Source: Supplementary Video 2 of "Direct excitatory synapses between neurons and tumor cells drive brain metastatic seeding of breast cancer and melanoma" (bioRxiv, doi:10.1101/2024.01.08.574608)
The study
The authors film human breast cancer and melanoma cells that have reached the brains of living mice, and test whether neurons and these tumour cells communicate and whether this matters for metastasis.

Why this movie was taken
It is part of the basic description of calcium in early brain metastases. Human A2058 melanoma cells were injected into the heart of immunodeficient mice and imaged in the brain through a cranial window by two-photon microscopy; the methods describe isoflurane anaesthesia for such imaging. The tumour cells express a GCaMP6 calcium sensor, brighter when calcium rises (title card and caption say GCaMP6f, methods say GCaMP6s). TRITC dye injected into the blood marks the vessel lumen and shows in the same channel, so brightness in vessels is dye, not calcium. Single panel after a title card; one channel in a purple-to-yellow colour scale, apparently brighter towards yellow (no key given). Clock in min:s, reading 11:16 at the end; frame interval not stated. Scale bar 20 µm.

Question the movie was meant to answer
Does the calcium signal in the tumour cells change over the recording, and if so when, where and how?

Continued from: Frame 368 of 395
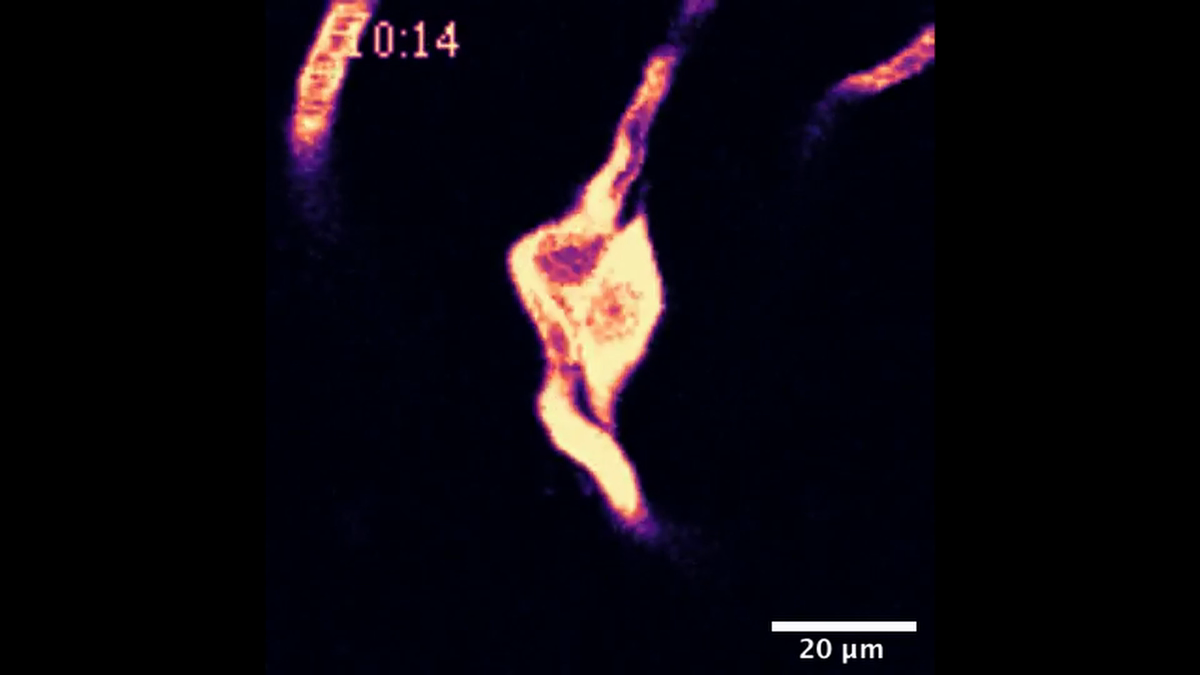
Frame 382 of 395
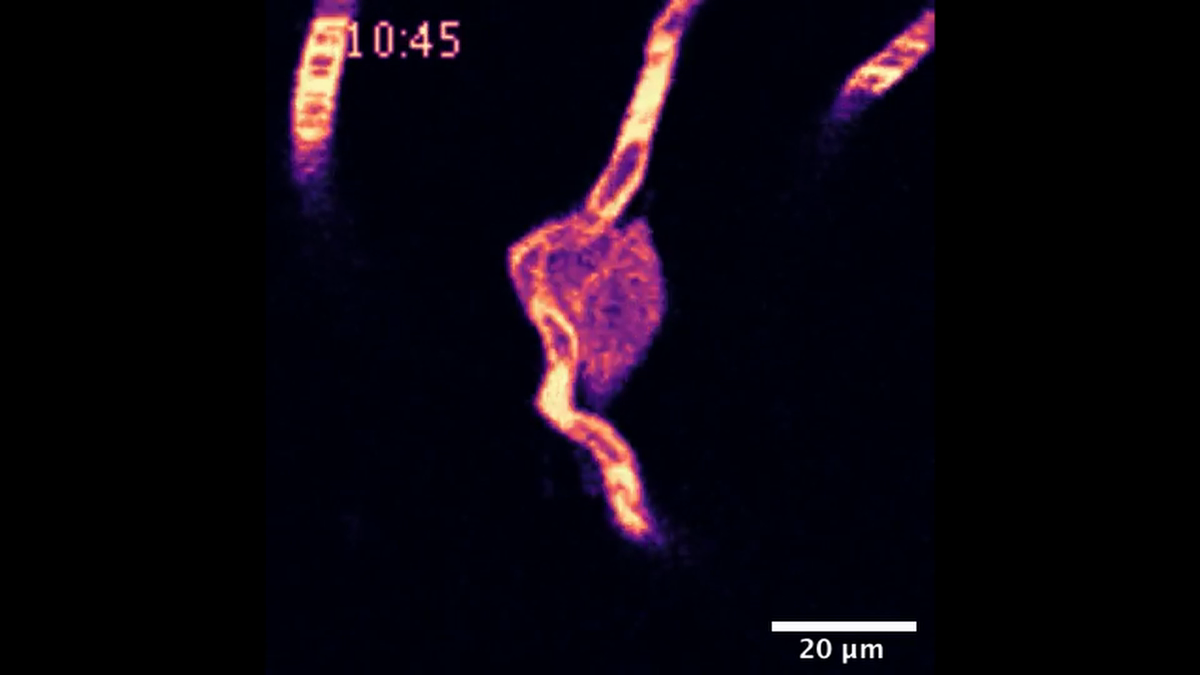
The strong rise has again become a two-cell event, and both melanoma cells have since cleared it. At 10:18 the capillary-side partner's cytoplasm is bright around its darker nucleus, while red cells darken the neighbouring lumen, so this is GCaMP6 and recruitment is confirmed. All three of the spindle cell's brightest rises have now been followed by the partner, while weaker ones showed no clear recruitment. That favours a threshold-dependent relay, though a shared, stronger input could do the same.

The spindle cell's nuclear region peaks near 10:18 and is dimmer by 10:25, suggesting that its calcium is already falling while its cytoplasm still saturates the display; a focus shift may add to this. Both cells are clearly fading by 10:34 and close to rest by 10:42–10:45. Pumps therefore ended the rise within about 35–40 s of 10:06.

Red cells line the whole bend at 10:18 and 10:34, so the host capillary remains open beside the active cells.

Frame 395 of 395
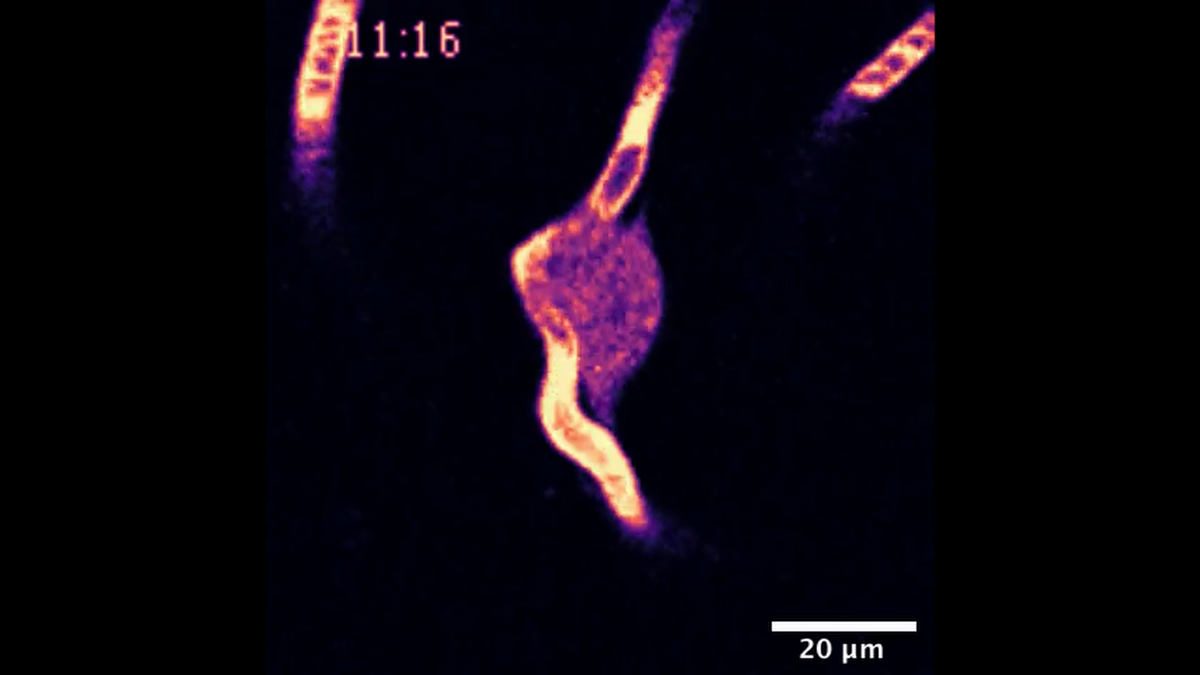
Both melanoma cells end the recording near rest, holding calcium low for about 30 s after clearing the last shared rise. From 10:45 to 11:16 GCaMP6 stays dim in the spindle-shaped cell and its capillary-side partner, with no front or flash. At 11:12 and 11:16 the partner again spans the bend as plasma shrinks to a crescent, which fits the small focus shifts seen before rather than a calcium change. Red cells and plasma keep rearranging in the host capillary.

Calcium in these early metastatic cells therefore does change, in irregular bursts. The spindle cell made eight clear pulses: a first from 01:01, a bout of three peaking near 03:10, 03:41 and 04:09, then ones peaking at 05:50, around 06:25, at 08:37 and around 10:15. The partner joined only the three strongest, each time about 3–10 s later. A relay that needs a strong enough rise, through gap junctions or released ATP, is probable, but a shared outside input would look similar. The movie does not show whether neurons supply the trigger, and one pair of cells cannot show how common this is.

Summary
Two touching human melanoma cells, probably separate because GCaMP6 can stop sharply at their contact, sit in the hollow of a brain capillary bend. Red cells and plasma rearrange in the lumen throughout, consistent with continued flow. Both cells rest at low calcium until about 01:00. The spindle-shaped cell then makes eight clear pulses. The first starts at 01:01. A bout of three peaks near 03:10, 03:41 and 04:09 falls only partway between pulses and ends by about 04:54. The others peak at 05:50, around 06:25, at 08:37 after a moderate shoulder from 08:11, and around 10:15. Fainter gains appear near 05:10 and, less surely, from 07:08 to 07:46. Its capillary-side partner joins only the three strongest (from 01:09, by 06:27 and from about 10:09), roughly 3–10 s later each time, and stays dark in the others. Both cells end near rest at 11:16.

Probably, release from the endoplasmic reticulum or entry through membrane channels raises calcium, and pumps then clear it. A strong rise may recruit the partner through gap junctions or ATP, but a shared input would look similar.

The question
Yes, calcium changes, and the movie answers this clearly for when and where but only partly for how. Frame 133 shows rest; frames 136 and 147 show the spindle cell leading and the partner joining. Frames 190, 203 and 214 show the three-pulse bout confined to the spindle cell, as do 257 and 327 for later single rises. Frames 271 and 272, then 367 to 371, repeat the leader-follower order, and frame 395 shows rest. The pulses vary in strength and duration and are irregularly spaced, about 30–40 s apart within clusters and up to about two minutes between them. The cytoplasm brightens most, around darker probable nuclei. Dye and small focus shifts cannot explain the large rises, though they obscure weak ones and hide the cells at 01:34 (frame 148). The strongest rises reach the display ceiling, so their true heights cannot be compared. The calcium source and trigger, including any neuronal input, are not shown.

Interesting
1. The spindle cell leads all three shared events, and only rises that reach the display ceiling are shared; one nearly as bright at 05:50 is not. This could mean a threshold-dependent relay, perhaps through gap junctions or a bridge left by a recent division. I am fairly sure of the order, but unsure of the mechanism. Ablating the leader, uncaging IP3 in it, or blocking connexins or ATP receptors would test it.

2. The spindle cell's activity takes different forms: single pulses of about 20–40 s, a two-minute bout of three incompletely cleared pulses, and a 25 s shoulder before a peak. Different balances of store release, entry and pumping could explain this. In uveal melanoma lines driven by GNAQ/11, spontaneous oscillations occur about 0.2 times per minute and speed up when IP3 breakdown is inhibited (PMC12450637); whether A2058 cells work alike is a guess. Faster imaging with an endoplasmic-reticulum calcium sensor, plus blockers of IP3 receptors or calcium entry, could separate these routes.

3. Plasma in the bend repeatedly gives way to dim material continuous with the partner. The capillary probably wraps over or under that cell, so it may have left the lumen; partial retention inside is possible. My confidence is moderate. Z-stacks with a labelled endothelium or basement membrane would decide, and could show whether calcium differs before and after exit.

